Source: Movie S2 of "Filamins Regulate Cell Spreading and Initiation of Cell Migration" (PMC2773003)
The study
The authors lower the levels of filamins (FLNa, FLNb, FLNc), a family of actin-binding and crosslinking proteins, in cultured human cells by shRNA knockdown or induced degradation, and test what this does to cell spreading and random migration.

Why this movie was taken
It compares HT1080 human fibrosarcoma cells, wild type (WT) and with FLNb stably knocked down by shRNA (FLNbKD), mixed in one dish coated with 5 µg/ml fibronectin. Unattached cells were washed off 10 min after plating; phase-contrast imaging (10× objective, 37°C) began 1 h after plating, one frame every 5 min. The printed clock runs from 0 to 300 min. The cells were then fixed and stained for FLNb: the fluorescence image at the end (bright on black) shows this stain. FLNbKD cells, identified by the stain, are outlined in the last phase frame and in the fluorescence image; cells without an outline are WT. The caption gives a scale bar of 20 µm.

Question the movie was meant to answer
How do cells with and without FLNb knockdown behave on the same fibronectin surface over 5 h, in movement and shape?

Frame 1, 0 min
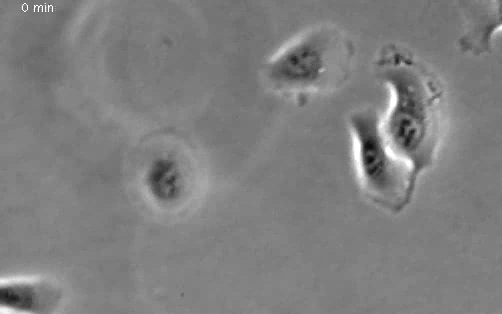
HT1080 fibrosarcoma cells are settling on fibronectin, which they grip through integrins, chiefly α5β1 in work on this line. Actin polymerisation normally pushes out a thin lamella, new adhesions anchor it, and myosin pulls the cell body and rear forward. Filamins are dimers that crosslink actin into networks and bind integrin β tails, so they could influence both protrusion and the adhesion-to-cytoskeleton link. With FLNb depleted in some cells, the experiment asks whether spreading, polarity or migration suffers, or whether the remaining filamins, such as FLNa, suffice.

One hour after plating, the cells are attached and spread but differ in polarity. One isolated cell is still radially symmetric, its thick nuclear region ringed by a thin lamella, so it has not chosen a front. Its upper neighbour has a broad, thin lamella on one side and a steep, phase-bright edge on the other, suggesting a front and rear. The larger cell of the close pair carries dark, folded ruffles along its outer margin, probably active actin-driven protrusion, and narrows to a thin process running beside its partner, perhaps a tail or the partner's own edge. A single frame cannot show movement, and genotype stays unknown until the FLNb stain.

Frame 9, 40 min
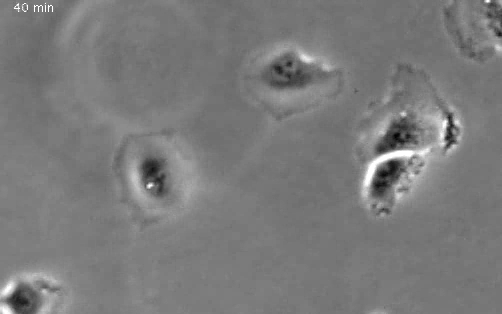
The cells are rebuilding their fronts and rears faster than they are travelling, a sign of quick actin and adhesion turnover in unstable polarity. The upper cell has reversed: its broad lamella now lies on the side facing the isolated cell and below, while a steep, phase-bright edge has formed on its opposite upper flank. The isolated cell stays broadly spread, with a more angular margin and transient ruffles but no lasting front.

In the close pair, the larger cell fans out on both flanks by 25 min, ruffling on each side. The thin process remains joined to its base as the partner pulls away from it, so it was probably this cell's tail. It turns beaded by 30 min, and by 35 only the partner's ruffles mark its line, so it either retracted under myosin tension or was lost against that spreading margin. The smaller partner then shows a smooth, steep border against its neighbour and ruffles on the free side, suggesting contact inhibition of protrusion, though spontaneous repolarisation is possible. Genotypes are still unknown, so none of this can yet be tied to FLNb.

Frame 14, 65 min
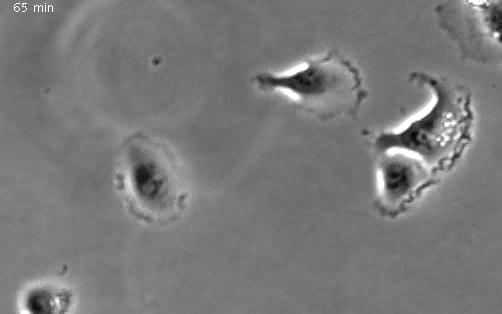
Three cells have now resolved competing protrusions into a front and rear, and their rears collapse faster than their fronts advance. The larger cell of the pair keeps lamella on both flanks until 50 min; by 55 min one flank has caved into a steep, concave edge strung between two points that hold. This suggests myosin contraction working against the last firm adhesions, while ruffling persists opposite. Phase-bright vesicles appear beside those ruffles at 45 min and persist, probably macropinosomes formed as ruffles folded back.

Its smaller partner has spread a new lamella on its free side, making a nearly continuous ruffled margin with its neighbour while their shared border stays quiet, which supports contact inhibition. The upper cell extends toward the pair first; only between 60 and 65 min do its rear flanks pinch into a tail, so its earlier front was temporary. The isolated cell ruffles around its margin but barely moves, showing that active actin without asymmetry gives little travel. Genotypes remain unknown.

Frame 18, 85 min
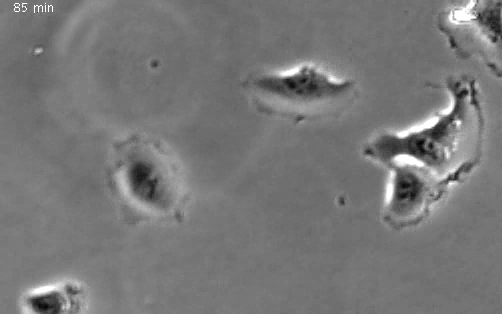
Polarity here is easily overturned: the upper cell turned its front-rear axis by roughly a quarter turn with almost no net travel. Its tail did not retract but thickened and ruffled from 70 min, then spread again. By 80 min one lamella ran along the whole lower flank, while the upper flank drew in to a steep edge strung between two pointed ends. Actin protrusion probably restarted at the tail and spread sideways as contraction strengthened opposite. This makes the front and rear I described at 65 min only temporary.

In the larger paired cell, a thin lamella pushes beyond the ruffles from 75 min, so protrusion now becomes spreading, probably because new adhesions hold. One rear anchor draws forward, leaving a thin strand, probably a retraction fibre; the other re-spreads a small fan, so the cell stretches rather than advances. Its vesicles thin out, as expected if macropinosomes shrink or fuse.

The smaller partner keeps travelling behind its ruffled side, by about half a nuclear length in these 20 min, relative to fixed marks on the dish; the isolated cell still ruffles in place.

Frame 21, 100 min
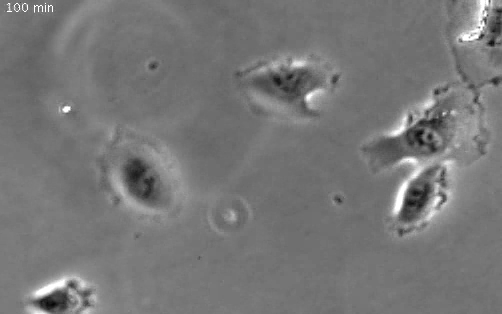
Contracted edges are turning back into protruding ones, so in these cells a rear is a reversible state. In the larger paired cell, ruffles break out along the steep, concave flank by 90 min, and by 100 min lamella has filled much of it. Its old rear anchor widens from a ruffled fan into a flat, quiet sheet. Probably local Rac-driven actin assembly is overcoming Rho-myosin tension, with new adhesions holding the gain. The cell spreads in several directions while its nucleus hardly moves. Its front also meets the spreading lamella of the cell above, too recently to judge any contact response.

The upper cell does the same: its steep upper flank ruffles from 90 min, and a new lobe leaves a tight, phase-bright notch beside the old tip, probably contractile cortex between two adhesive points.

The smaller partner elongates and shifts toward its ruffled side, opening a gap between the two cells, though one end still touches its neighbour. The isolated cell stays put.

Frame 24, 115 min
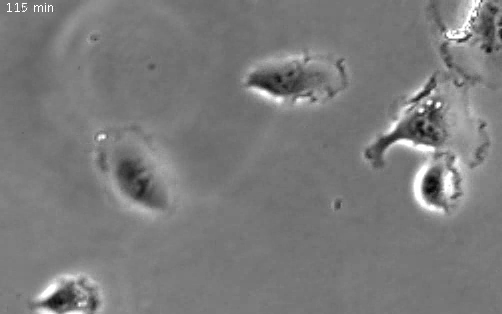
The cells are repolarising largely by withdrawing lamella, so contraction sets most of their shape change here. The smaller partner loses its lower ruffles by 105 min, tapers to a point by 110, then has snapped that end in by 115. It is left compact with a steep, rounded rear and a ruffled lamella opposite, and its nucleus has shifted forward. The slow taper and sudden recoil suggest that myosin tension built up until the last rear adhesions failed.

The larger paired cell's flat rear sheet narrows to a forked tail, while its opposite front gains little. I suggested at 100 min that new adhesions were holding that sheet; they did not last. Its vesicles are now fewer, larger and brighter, perhaps fused macropinosomes.

The upper cell swaps its two flanks. Its notch opens along the lower side by 105 min and by 110 has replaced that lamella with a steep, phase-bright edge, while ruffled lamella takes over the upper side and the end facing the pair. The far end then sharpens into a tail. The side that protruded at 85 min is thus now the contracted one. Even the isolated cell now tapers at one end and keeps its ruffles mainly at the other, its first clear asymmetry, without obvious travel.

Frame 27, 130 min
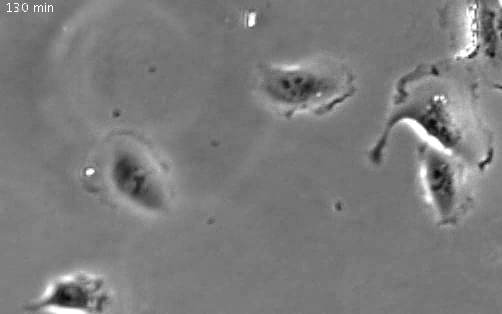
The larger paired cell is rotating its axis again, and this time protrusion does most of the work. Ruffles spread along its steep outer flank by 120 min, join into one continuous band by 125, then move outward as lamella fills in behind. On the opposite side, the phase-bright edge deepens into an arc between the tail and the partner contact. The tail thins and loses its fork, but its tip barely moves. Probably actomyosin is pulling against an adhesion that still holds.

The smaller partner starts to re-spread within 5 min of its recoil. It elongates from the end it had just withdrawn and flattens as its bright halo fades, so its adhesion was lost only locally and briefly.

The upper cell's tail pulls in by 120 min and its nucleus shifts forward. Lamella then returns around that rear and the lower flank while the upper flank steepens, so a modest step ends in another turn. The isolated cell only ruffles in place.

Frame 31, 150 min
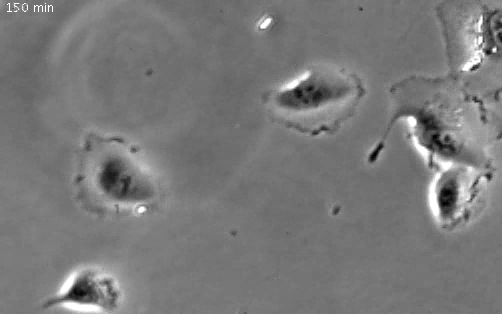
The isolated cell has turned asymmetry into travel. Ruffles gather on the side opposite its taper at 135 min, become a broad lamella by 145, and its nucleus shifts that way as the tapered end draws in. This first clear step supports the link between asymmetry and displacement.

In the larger paired cell, the ruffled band flattens into a thin, quiet lamella by 150 min, probably as new adhesions hold. Its tail thins to a thread with a swollen tip that stays put, so that anchor resists a pull the cell cannot yet break. A cell near the lower edge moves tail and body forward together behind its ruffled front, as expected when rear adhesions release.

The upper cell enlarges its lower lamella, withdraws one end between 140 and 145 min and steps forward. The smaller partner's re-spreading fails: the end against its neighbour pulls in by 150 min, rounding the cell while ruffles continue on the free side. Genotypes remain unknown.

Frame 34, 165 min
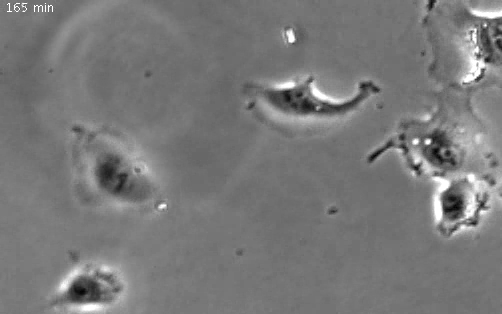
The larger paired cell is turning its contracted rear back into a protruding edge. Ruffles erupt along the concave flank by 155 min, and the cell margin spreads toward the trapped tail, shortening and thickening it while its tip stays put. The cell thus begins to reclaim the tail by growing toward its anchor rather than breaking it. Meanwhile the quiet lamella facing the upper cell withdraws between 155 and 165 min, so the adhesions I inferred there at 150 min did not last. Two phase-bright vesicles appear behind the new ruffles, probably fresh macropinosomes.

The upper cell stretches into a crescent: its upper flank caves in within 10 min between a small central spike and a ruffled arm. Probably myosin tension is bowing the cortex between points that still adhere. Its lower lamella persists but ruffles less, and the nucleus moves little.

The smaller partner stays compact, ruffling on its free side. The isolated cell stalls after its step, its ruffles shrinking toward one corner.

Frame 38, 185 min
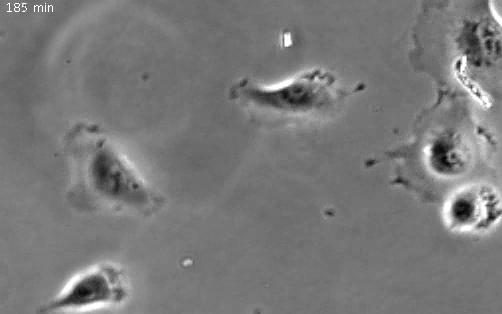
Two cells are refilling contracted flanks by restarting protrusion beside tethered tails. In the larger paired cell, ruffles line both sides of the trapped tail's base by 170 min, then give way to broad lamella reaching toward the partner. The tail's body becomes a thread while its tip holds, supporting reclamation by growth rather than breakage. Its nuclear region hardly moves but domes up, ringed by a bright halo by 185 min, so the cell body is probably thickening even as its margin spreads. On the opposite flank a steep arc forms, ruffles, and is gone by 185 min, so a contracted edge here can reverse within about 15 min.

The upper cell does likewise: ruffles spread from its central spike into the bowed flank, and the arm shrinks to a beaded thread. Probably renewed Rac-driven actin assembly outcompetes local myosin tension.

The smaller partner, meeting its neighbour's ruffles by 180 min, rounds up by 185 yet keeps ruffling on its free side. That favours contraction or adhesion loss, perhaps contact-triggered, over mitotic rounding. The isolated cell straightens one flank and keeps lamella opposite, repolarising with little travel.

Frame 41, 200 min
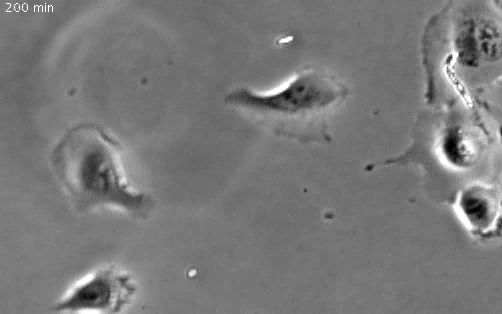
The isolated cell is repolarising again, this time with a clearer front and rear. Its scattered ruffles at 190 min give way to one rounded, ruffle-edged lamella by 200, while both flanks cave in around the opposite end and leave a blunt tail. Probably actin assembly is confined to the front as myosin tension narrows the rear, though the nucleus has barely followed.

The upper cell absorbs its beaded thread between 190 and 195 min as lamella spreads over that end. It then pushes lamella from its lower flank, while its opposite end loses its ruffles and tapers.

In the larger paired cell, ruffles flatten into thin, quiet lamella, yet the tail tip still holds: growth has not reclaimed the tail as I suggested at 185 min. The nuclear region shifts slightly away from it.

The smaller partner becomes angular, with a steep edge facing its neighbour and ruffles opposite, and shifts away. Flattening without division further weakens mitotic rounding. The lower cell advances as its tail follows.

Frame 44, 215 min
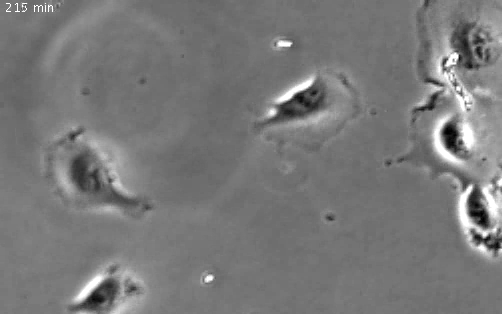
The larger paired cell's trapped tail is finally giving way. Its tip, fixed since about 130 min, holds through 205 min, then slips toward the cell body by 210 and further by 215, leaving a short, beaded stub. The gradual slide suggests that adhesions peel or slip under myosin tension rather than snap. Between 210 and 215 min the thin lamella beside the partner also withdraws into scalloped arcs, while ruffles erupt on the flank facing the cell above. The nucleus hardly moves.

The smaller partner elongates and shifts away behind its ruffled free end, still touching its neighbour at the rear.

The upper cell makes a clearer step: its tail shortens most between 205 and 210 min, lamella fans out around the opposite end and the nucleus advances. Here, front growth and rear release are coupled.

The isolated cell's nucleus now follows its ruffled front, but the tail tip holds, so the cell stretches. The lower cell keeps advancing with its tail. Genotypes remain unknown.

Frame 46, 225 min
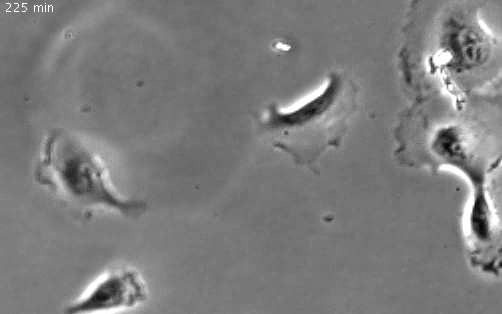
The larger paired cell has turned its failed tail's side into a front. The last beaded stub is absorbed by 220 min, and by 225 a broad, ruffle-edged lamella covers that flank while the nucleus moves slightly toward it and its halo dims, so the cell body is probably flattening. Releasing the anchor may have freed membrane and actin for protrusion, though timing alone cannot prove it. The scalloped edge beside the partner collapses into a steep, bright arc, as expected if cortical tension rises there. The partner moves its body away behind its ruffles, drawing the contact into a narrow neck, so that junction still holds.

The upper cell's step does not continue: its upper flank bows inward, bending the cell body into a crescent. Its lamella broadens downward by 220, then withdraws into points by 225, probably where adhesions survive.

The isolated cell's front advances slightly and its tail thins, with the tip nearly fixed. The lower cell mainly gathers ruffles at its front.

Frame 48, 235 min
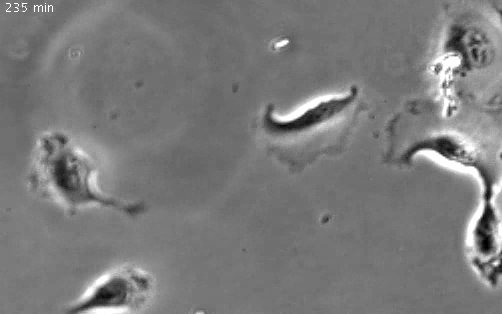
Tension is now reshaping three cells between their remaining anchors, with protrusion continuing on the opposite sides. In the larger paired cell, the bright arc lengthens along the flank until it reaches the front's lower corner, where the edge hooks around a holding point. The nuclear region is drawn out along this arc, probably by actomyosin pulling the cell body against it, while the front lamella advances by 230 min and then holds. The partner moves farther away and the neck thins, yet the junction survives.

The cell above the pair keeps its broad lamella until 230 min, then loses most of that flank by 235, leaving a steep edge, as expected if many adhesions fail together.

The upper cell fills in the points of its lamella by 230 min, so I read that retreat too strongly. Its body stretches between two hooked tips with little travel. The isolated cell's body shifts toward its ruffles as its tail narrows, but the tip still holds. The lower cell advances slightly.

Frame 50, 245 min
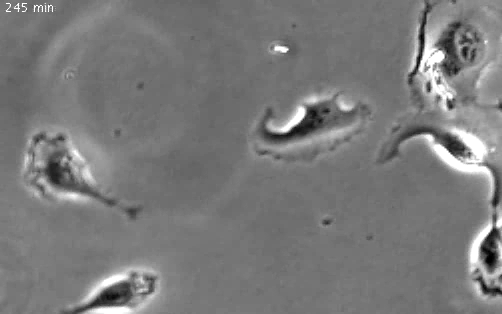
The larger paired cell has lost the front it built at about 225 min. Between 235 and 240 min its broad lamella draws in to a narrow ribbon, and by 245 only a curved, tapering arm remains, its tip still extended. A halo now lines both sides of the nuclear region, so the cell body is probably thickening as adhesions fail and myosin gathers it in. The neck to its partner thins to a thread but holds.

The cell above re-spreads as quickly as it withdrew: new lamella passes its steep edge by 240 min, and a dark ruffle lines the margin by 245. Contraction there was only a pause.

The upper cell's bowed upper flank breaks into small points by 240, then its middle pushes out a ruffled sheet between two bright notches, so protrusion again erupts from a contracted edge.

The isolated cell's ruffles join into a wider, advancing front. Its tail tip hardly moves, so the cell mostly stretches. The lower cell creeps forward.

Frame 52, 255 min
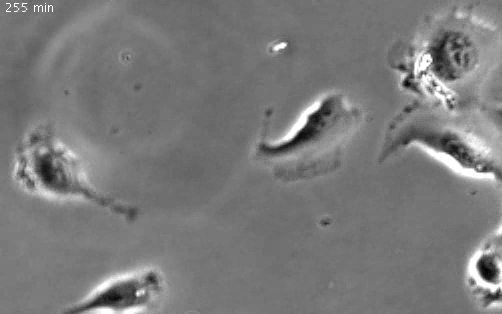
The larger paired cell turns its gathered arm back into a spreading front. At 250 min the arm is still narrow, but by 255 a beaded, ruffling margin has moved outward from its upper side with lamella filling in behind, while the arm's tip holds. The opposite flank straightens into a steep edge, so protrusion and contraction again take opposite sides. The thread to the partner survives at 250 min but is not visible at 255, when the partner is rounder, probably because tension across the junction was released. The thread may have broken or swung out of view.

The upper cell's ruffled upper sheet was brief: that flank becomes one smooth, tense edge and a hooked tip thins to a probable retraction fibre. New lamella advances from the lower flank, restoring a clear front and rear.

The cell above loses its outer lamella as the ruffle folds inward, then puts out a small rounded lobe. The isolated cell's body follows its front against the fixed tail tip.

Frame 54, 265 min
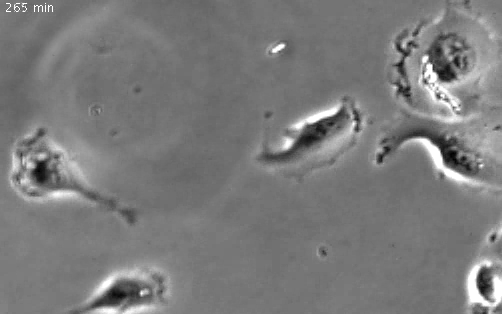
Protrusion is shifting sideways along margins that had just contracted, and the cell above the pair shows this best. Its ruffles lie crumpled at 255 min against a refractile, chain-like body that it carries, and split into lobes by 260. By 265 they form a folded band at the edge of a wide new lamella, probably through renewed Arp2/3-driven assembly. That chain has kept its bent-rod shape while swinging round with the cell since before 185 min, so it is more likely carried or engulfed debris than a group of the cell's own vesicles. The cell's border with the larger paired cell is smooth and unruffled, consistent with contact inhibition.

The larger paired cell's new front fails. Its margin ruffles at 260 min, then narrows to a hooked, ruffled arm as the opposite flank bows into a deep arc, probably under myosin tension between the arm and the cell body. Small points appear lower on that flank, and the end toward the partner flattens. The partner stays rounded, with no connecting thread visible.

The upper cell's tense upper flank straightens and breaks into a notch as ruffles gather at its far end; its lower lamella stops advancing. The isolated cell's front creeps forward against its fixed tail tip, and the lower cell's front ruffles edge forward.

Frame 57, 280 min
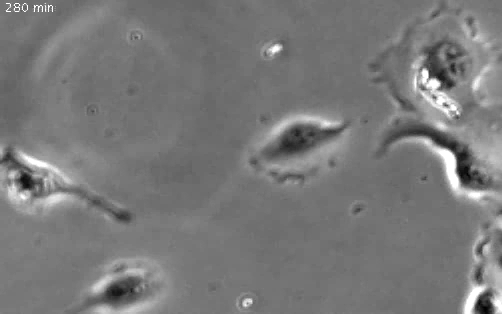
The cell above the pair is turning ruffles into spread area. Its folded band gathers into one dark crest by 270 min, then thin, quiet lamella extends beyond it, and by 280 a broad sheet reaches farther out with small ruffles at its edge. Probably new adhesions now hold the membrane flat, though similar sheets here have failed.

The larger paired cell loses the ruffles on its arm by 270 min, and the arm becomes a smooth, tapering hook whose tip stays nearly fixed. The steep flank deepens as the nuclear region shifts away, so the former front now looks more like a tail under tension.

The upper cell's end ruffles also fade, leaving a taper, while its lower flank ruffles anew and the nucleus shifts away from that taper. The isolated cell's body keeps moving, stretching the tail against its nearly fixed tip.

The partner's rounded body shifts away as a ruffled margin widens between it and the larger cell. A dark patch lies behind that margin at the edge of the field, so the lamella probably belongs to another cell coming in from outside rather than to the partner.

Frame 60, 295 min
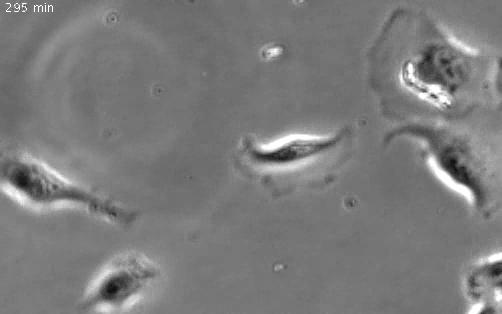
The cell above the pair is committing to one broad front, while its contractile edge forms on the opposite flank. Its ruffles gather into a band along the advancing margin by 290 min, then flatten into a smooth, quiet lamella by 295. In that last step its far upper flank caves into a steep, phase-bright arc. Probably adhesions stabilise the front as myosin tension overcomes those at the new rear.

The upper cell spreads lamella below until 290 min, then its upper flank bows in within 5 min, pulling the cell body into a thin crescent strung between two tips. The lower lamella survives, so contraction is again local.

The isolated cell's tail tip flares into a small fork by 290 min and the tail then ruffles and thickens, so protrusion has restarted at an end that had been only an anchor.

The larger paired cell's hook tip retracts slightly, as expected for a rear. The lower cell ruffles and thickens without advancing. The ruffled margin near the partner now proves to belong to a second cell: its own dark body enters the field by 285-290 min and a steep edge tops it by 295, while the partner itself slips almost out of view. Genotypes await the stain.

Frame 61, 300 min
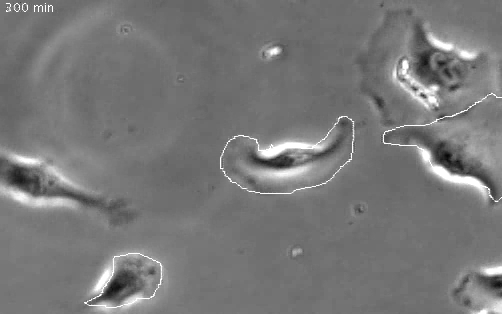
The FLNb identification now shows that these cells can protrude, contract and polarise with or without normal FLNb. The outlined FLNbKD cells are the larger paired cell, the upper cell and the lower cell; the isolated cell and the cell above the pair are WT. The smaller partner has left the view, so its genotype stays unknown, and only the edge of the unoutlined newcomer in the corner can be seen. Both genotypes built and lost fronts, and both held stubborn tails, so that anchoring is not peculiar to knockdown. The remaining filamins, especially FLNa, probably suffice here, but a few cells cannot rule out differences in speed or persistence.

In this last step, the upper KD cell's lamella loses its ruffles and spreads around one tip while its opposite flank stays tense. The larger KD cell's hook straightens and its steep flank turns scalloped, probably between surviving adhesions; the drawn outline hides its exact margin. Among the WT cells, the isolated cell's tail tip fans into ruffles, and the cell above the pair renews a ruffle as its contracted flank divides into two arcs.

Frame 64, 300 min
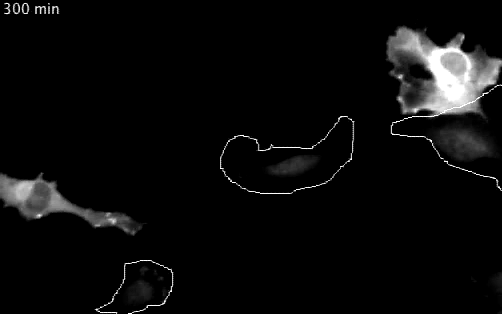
The FLNb stain confirms a large difference in FLNb between cells that had all protruded, contracted and repolarised. The isolated WT cell and the WT cell above the pair carry FLNb through cytoplasm and protrusions. The outlined FLNbKD cells show only a faint signal over the nuclear region, a few times dimmer as displayed than a typical part of a WT cell; it could be residual protein or nonspecific antibody binding.

In the WT cells, small bright spots at the margin and in the isolated cell's ruffled tail end suggest FLNb joins actin-rich protrusions. The intense perinuclear signal may partly reflect cell thickness. A dark gap in the cell above the pair lies near one end of the refractile rod it carried; it could be a vacuole, a very thin patch or the rod's imprint. That cell's margin is now jagged and less extended, so it probably withdrew lamella before or during fixation.

The cell at the field's corner has no outline yet is nearly unstained, but only its edge is in view and it is not the smaller partner, so it decides nothing about either. Active KD cells make FLNb look dispensable for these behaviours, probably through FLNa, which was not stained here; a review likewise reports that losing FLNa or FLNb alone leaves motility unchanged, whereas losing both exposes defects (PMC7714767).

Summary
HT1080 cells move when actin polymerisation pushes out lamella, adhesions to fibronectin hold it, and myosin tension (inferred here) draws in the rest. Already spread at 0 min, they polarised repeatedly rather than once. The larger paired FLNbKD cell caved in one flank by 55 min and refilled it by 100. It then stretched a tail whose tip held from about 130 to 205 min before slipping free, and its next front collapsed by 245. The upper FLNbKD cell turned its axis several times, swapping its protruding and contracted flanks between 85 and 110 min, stepped forward around 205-215 min, and was a taut crescent by 295. The isolated WT cell ruffled around its margin for almost two hours, made its first clear step at 135-150 min, then from 215 min moved its body away from a nearly fixed tail tip. The lower FLNbKD cell travelled more steadily behind a ruffled front, and the smaller partner, of unknown genotype, went farthest, ruffling mainly on its free side. Protrusion alone gave little travel; cells moved when front growth was paired with rear contraction, and moved furthest when the rear also released.

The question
The movie answers this partly. The 300 min stain separates three outlined FLNbKD cells from two clearly FLNb-positive WT cells; the smaller partner had left the field by then and cannot be assigned. Both genotypes spread, ruffled, polarised, formed tails and changed shape (115, 200 and 255 min). Against marks fixed to the dish, which itself drifts, and in units of the isolated cell's starting diameter, net nuclear travel was about 1.5 for that WT cell, 1.7 for the lower FLNbKD cell from 40 min, 1.1 for the larger and 0.7 for the upper FLNbKD cell, and about 2 for the partner by 265 min. The WT cell above the pair moved about 0.4 after its nucleus was in view at 185 min. FLNb loss therefore does not abolish motility here, probably because other filamins remain: a review reports that losing FLNa or FLNb alone leaves motility unchanged, while losing both impairs the start of HT1080 migration (PMC7714767). So few cells cannot exclude differences in speed or persistence, and early spreading preceded filming.

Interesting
1. Contracted edges often became protrusive within 5-40 min, in FLNbKD cells (100 and 185 min) and in the WT cell above the pair (240-245 min). Tension may prime the next front, or Rac and Rho activity may simply fluctuate. The pattern is clear, its cause is not. Rac/RhoA biosensors with local myosin inhibition would test it.

2. Tail tips held for over an hour in the larger FLNbKD cell and nearly an hour or more in the isolated WT cell, while lamellae failed within minutes. Tips may keep mature adhesions that outlast the front's. I am fairly sure of the persistence, unsure of the mechanism. Live paxillin imaging, traction microscopy and calpain or FAK inhibition would test it.

3. FLNb formed bright spots at WT margins and in the isolated cell's tail end, which had resumed ruffling by 295-300 min. FLNb may join restarting protrusions or adhesions, but fixation or thickness could contribute. My confidence is low. Live tagged FLNb with actin and paxillin markers, normalised to a volume dye, would test it.

